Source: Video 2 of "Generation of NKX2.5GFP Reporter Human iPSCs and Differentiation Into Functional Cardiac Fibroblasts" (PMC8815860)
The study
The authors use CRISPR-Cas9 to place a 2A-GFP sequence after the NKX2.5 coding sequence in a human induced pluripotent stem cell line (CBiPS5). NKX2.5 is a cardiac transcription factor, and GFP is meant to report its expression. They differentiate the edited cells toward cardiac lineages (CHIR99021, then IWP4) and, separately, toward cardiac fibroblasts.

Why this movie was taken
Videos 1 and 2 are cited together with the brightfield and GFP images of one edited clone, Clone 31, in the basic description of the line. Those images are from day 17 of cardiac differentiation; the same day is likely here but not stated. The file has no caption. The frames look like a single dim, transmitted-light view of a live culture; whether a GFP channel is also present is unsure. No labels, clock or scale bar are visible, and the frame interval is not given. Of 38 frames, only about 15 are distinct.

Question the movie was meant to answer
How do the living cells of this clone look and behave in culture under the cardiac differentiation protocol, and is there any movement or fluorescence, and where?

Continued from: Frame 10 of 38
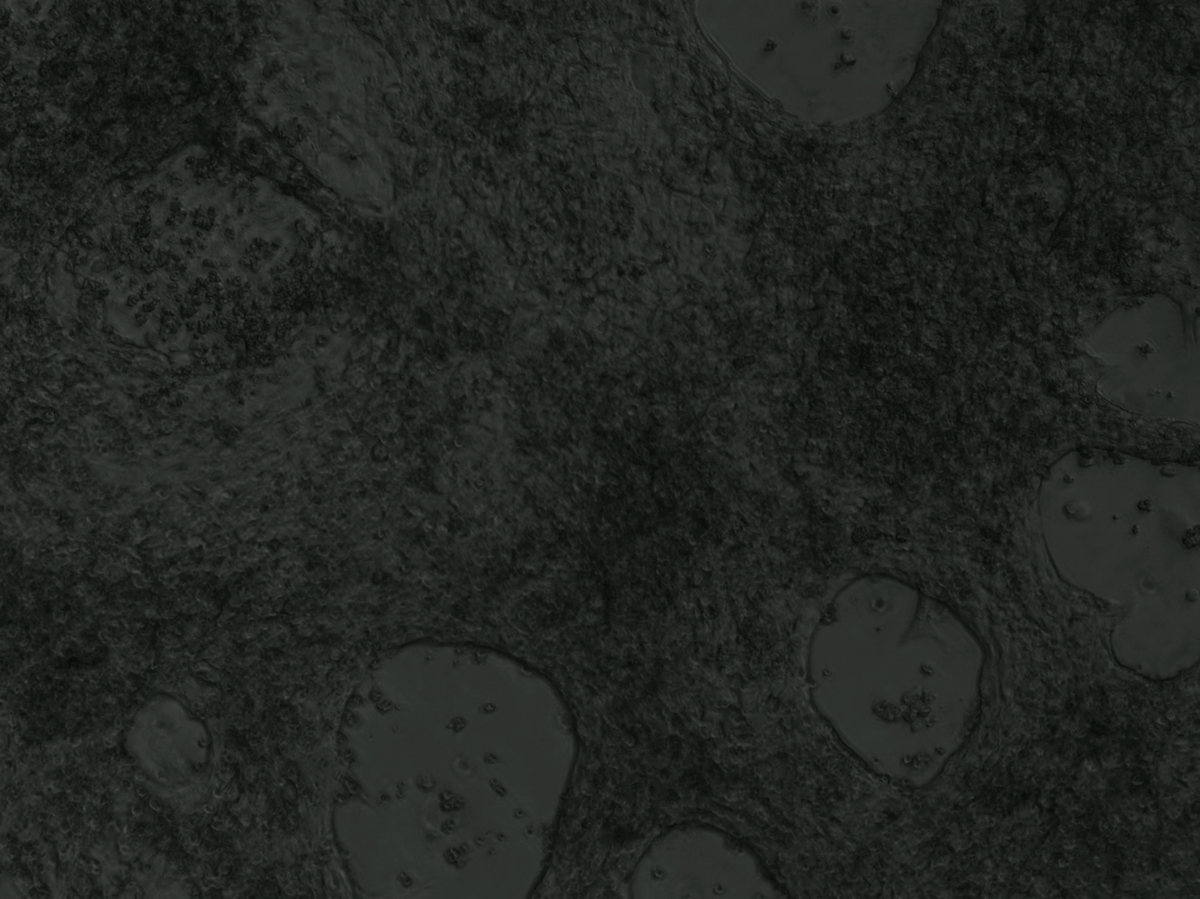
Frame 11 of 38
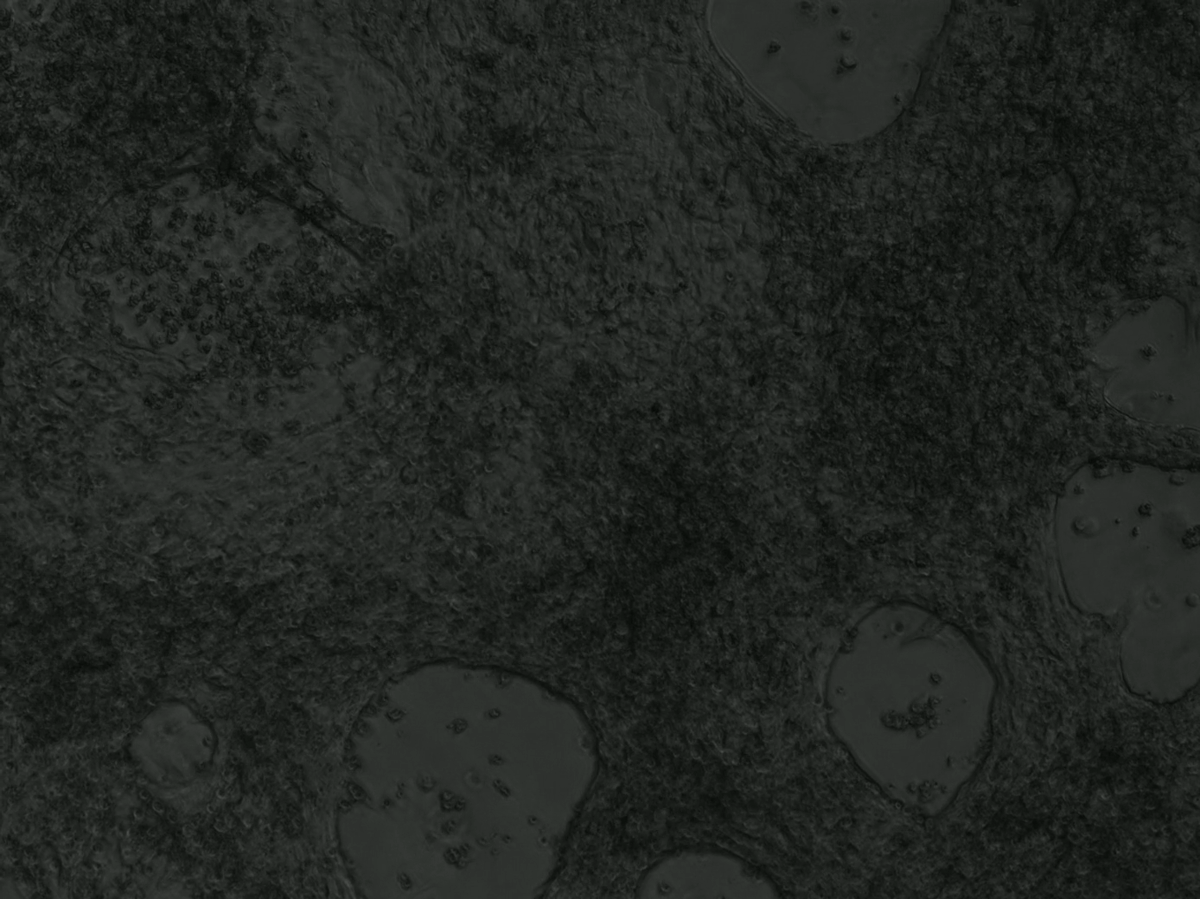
The sheet swings down and to the right again, undoing the previous upward, leftward stroke, as expected if cardiomyocytes near the thin patch contract and then relax. The patch regains its length as the dark strand's end moves away, and its round cells spread apart. Central cells are sharper again, which fits slower movement near rest or a return to focus, but contraction farther toward the lower right could still produce this stroke.

The oval opening's upper and lower rims descend by similar amounts in this interval, its width changes little, and its fold swings back toward the rim. This step therefore does not show the delay across the oval that I used to infer an upper-left source. Any lag may be too brief for this sampling, so the source remains open.

Upper and right-hand rims move over nearly stationary debris. The large opening's right rim moves outward more than its left, again pointing to uneven anchorage. No distinct GFP signal appears.

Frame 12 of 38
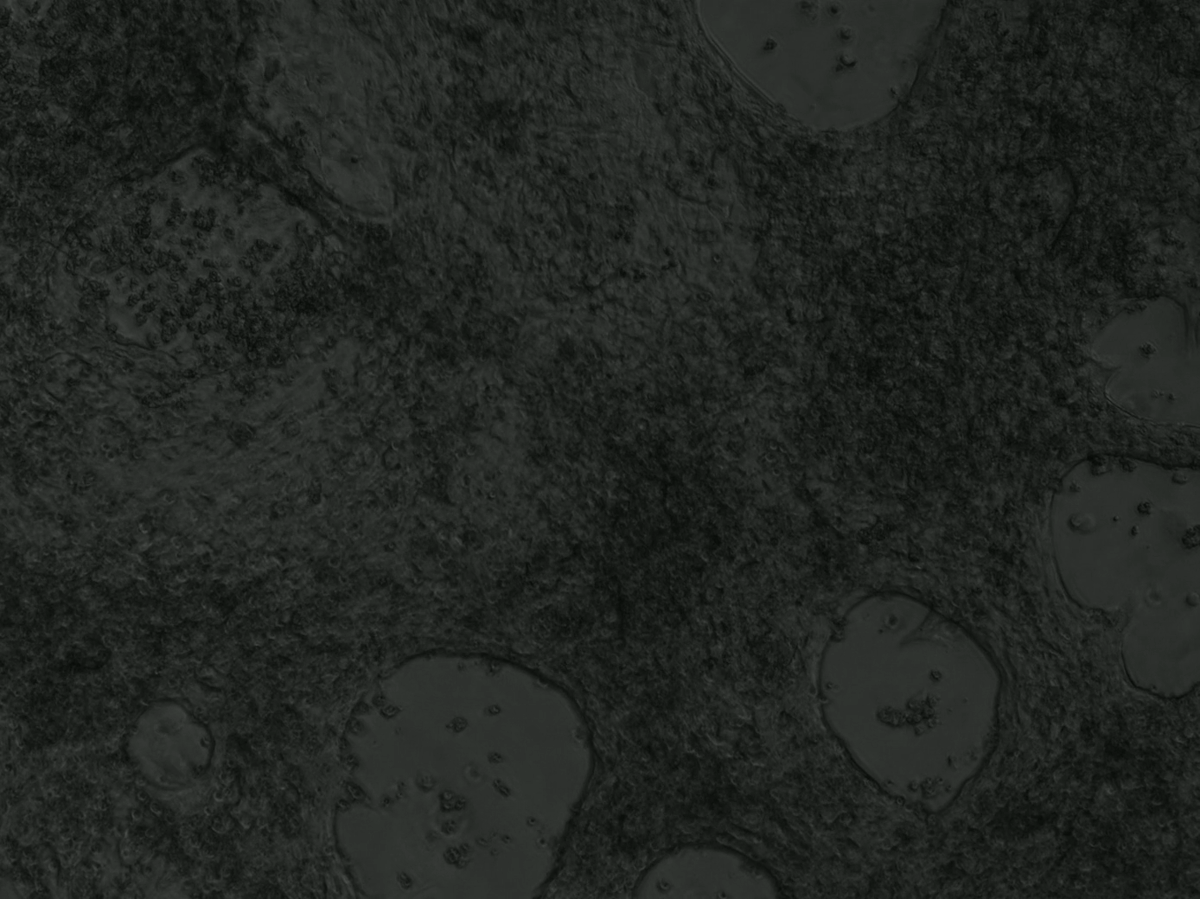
The sheet swings up and to the left for the fourth time, again probably because cardiomyocytes near the thin patch are contracting. The end of the dark strand and the adjoining central tissue move farthest, and the patch shortens as the round cells at its edge crowd against this corner. A thin region on the strand's other side gains a sharper curved rim, perhaps because the pull tightens that edge, though a height change could also bring it into focus.

The oval opening enlarges: its upper and left rims are drawn toward the patch while its right rim shifts slightly outward and upward. Its fold swings out again. Displacement therefore fades across this tissue, as expected for a pull from the upper left, but recoil after contraction elsewhere remains possible.

This return is caught two frames after the last, not three. That does not require irregular beating: a steady beat lasting slightly less than three frames would slip in phase and give an occasional two-frame gap, and the earlier returns were already being caught progressively farther from the extreme. No distinct GFP signal appears.

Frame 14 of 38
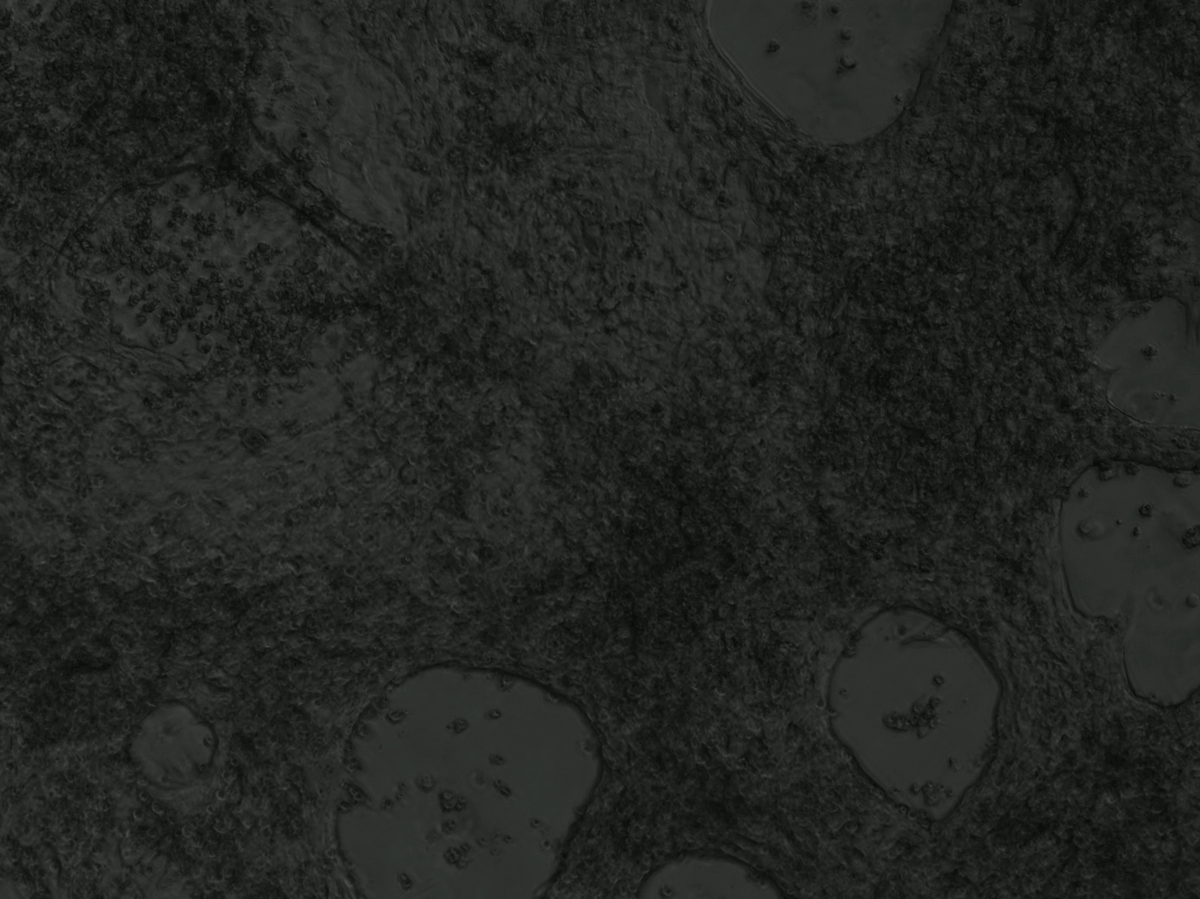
The strand's end shows no net movement at first, while the central tissue and especially the oval opening's right and lower rims move up and to the left; the whole sheet then recoils down and to the right, as expected if cardiomyocytes near the thin patch contract and relax. The strand need not have stopped. With a beat of just under three frames, it has probably gone on to its upper-left extreme and come back to the same place between frames, while the right-hand tissue, later in its cycle, is still near its own extreme. The oval's earlier enlargement was therefore partly a phase lag across the tissue, not simply displacement fading with distance as I suggested.

This lag fits a source near the strand, provided the beat is not faster than the sampling. It need not trace electrical conduction: in another human iPSC-cardiomyocyte sheet, excitation spread in one direction from one region, yet contraction started at several sites (PMC7511828). Slow mechanical transmission through soft, unevenly anchored tissue is equally possible.

On the recoil, the patch lengthens, the round cells at its edge spread and the curved rim across the strand loses its sharp edge, so that tightening was reversible. The fold swings back toward the oval's rim, while debris stays put. No distinct GFP signal appears.

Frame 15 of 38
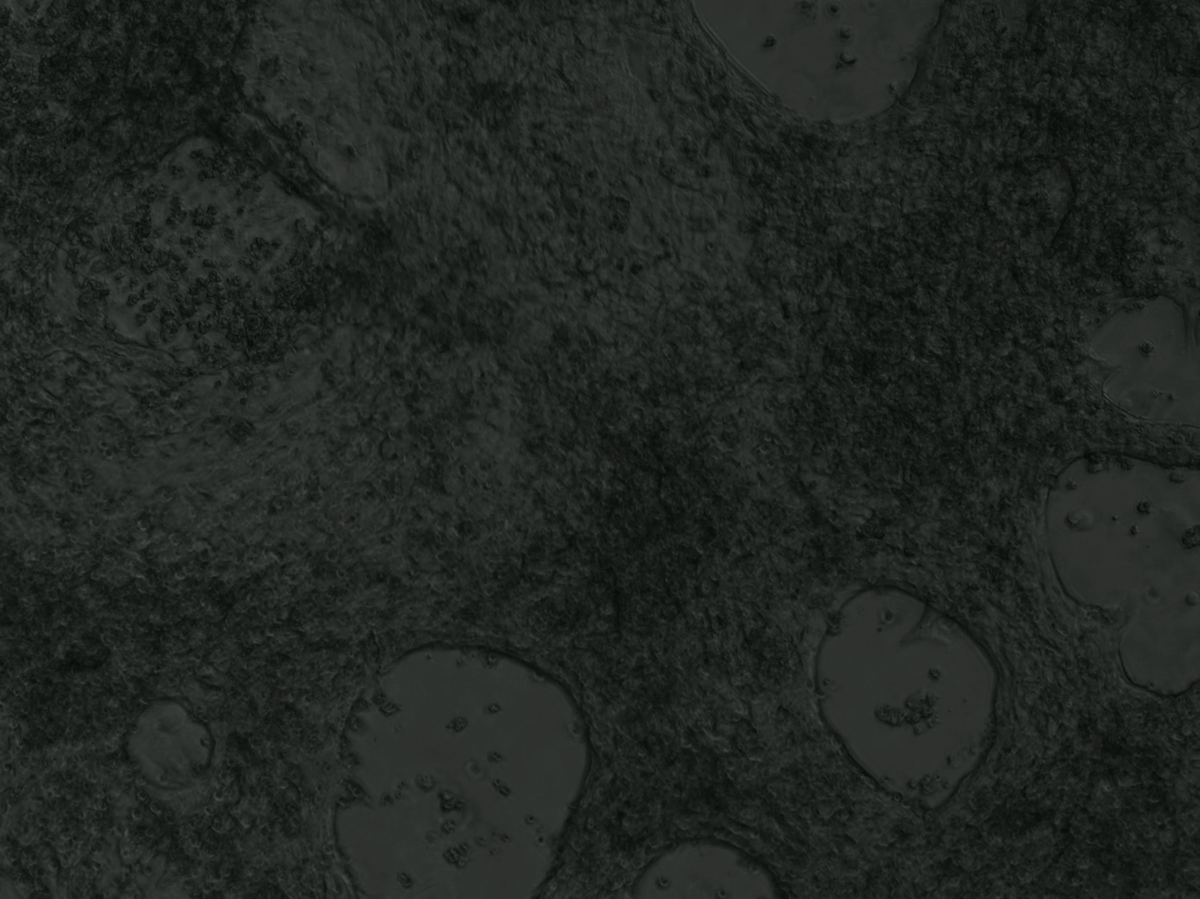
The sheet is pulled up and to the left for the fifth time along the same path, probably a new cardiomyocyte contraction. The dark strand's end and adjoining central tissue move farthest, the central cells smear as if still moving fast, the strand shortens by about 5%, and the curved rim beyond it sharpens again. The tissue now lies almost exactly where it was in the first frame, with the same central smear, so the sheet has returned to the same phase. Fourteen frames have held a whole number of beats, apparently five, which means a regular beat of about 2.8 frames, and the tissue recoils fully with no visible net retraction.

The thin patch does not simply shorten: its edge by the strand is drawn in and round cells crowd there, but its upper rim also rises, while its far-left and interior cells hardly move. The pulling tissue may therefore lie in the dense region above the patch and along the strand, with the patch's edges passively moved, a refinement of my earlier idea of contraction within or beside it.

The oval opening enlarges as its upper and left rims lead and its right rim shifts little sideways, and its fold swings out. This matches the earlier stroke where the right rim followed late, so lag is again likely. Debris in the large opening stays put, and no distinct GFP signal appears.

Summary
Human iPSC-derived cells in the cardiac protocol form a dense, mechanically connected sheet around smooth-rimmed, cell-free openings. The sheet swings repeatedly along one upper-left to lower-right diagonal, almost certainly because cardiomyocytes within it are beating. Sarcomere shortening would provide the pull, and cell junctions would carry it into passive neighbours and opening rims.

The motion is regular. Upward-leftward strokes are caught around frames 4, 7, 10, 12 and 15, and displacement throughout the 38 frames fits one steady beat of about 2.8 frames. Frames 15 and 29 return almost exactly to frame 1, so the tissue recoils with no lasting displacement. No frames are repeats; the later ones retrace the same cycle. Frame 4 lies near the upper-left extreme and frame 11 near the lower-right one. The sheet spends more of its time toward the lower right, and central cells blur most around the brief upper-left turn, so that turn is probably peak contraction. On those strokes the dark strand shortens by up to about a tenth and the thin patch's edge advances over round cells that hold still; both reverse on the return. The rate in beats per minute is unknown because the frame interval is missing, and the 2.8-frame period assumes the beat is not faster than the sampling.

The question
The movie answers the question for movement: a coherent sheet deforms and recoils rhythmically, as frames 4, 8, 11 and 15 show. Motion is strongest around the strand's end and adjoining central tissue, spreads to the upper, oval and right-hand rims, and is weak at the far left and around the small lower-left opening. Stationary debris rules out stage drift.

Spontaneous cardiomyocyte contraction is the best explanation, and it implies that the edited clone can make working cardiac muscle. Cell identity is not marked here, and this movie carries no fluorescence signal, only a uniform tint. The paper's Video 3, however, shows what looks like the GFP channel of the same field, swinging with a similar period of about 2.84 frames. There the signal fills the beating sheet, is strongest in the dense central tissue and high above the thin patch and on the right, and falls to background in the openings and the patch. This fits NKX2.5 reporter expression in the moving tissue, although thicker tissue would also look brighter and that file has no caption.

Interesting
First, the oval opening's far rim reaches its extremes later than the strand, by roughly a tenth of a beat or slightly more once the cycles are aligned. This could reflect slow conduction or mechanical delay in soft tissue, and the order would reverse if the beat were faster than the sampling. In another iPSC-cardiomyocyte sheet, contraction started at several sites although excitation spread from one region (PMC7511828). I am fairly sure of the phase difference and unsure of its direction and cause. Fast calcium or voltage imaging, with and without a myosin inhibitor such as blebbistatin, would separate them.

Second, parts of the sheet slide over the substrate while the large opening's left rim barely moves. Adhesion is probably uneven, and non-myocytes or matrix might anchor the still regions. I am fairly sure of the uneven motion, but not of the anchors. Traction-force microscopy with vinculin, fibronectin and cardiac troponin T staining would test this.

Third, the thin patch is probably not muscle but an opening floored with dead or loosely attached cells, its edges moved by contractile tissue above it and along the strand. Its still interior here and lack of signal in Video 3 both support this, with moderate confidence. Strain maps matched to NKX2.5-GFP and troponin, or local laser cuts, would show which regions generate force.

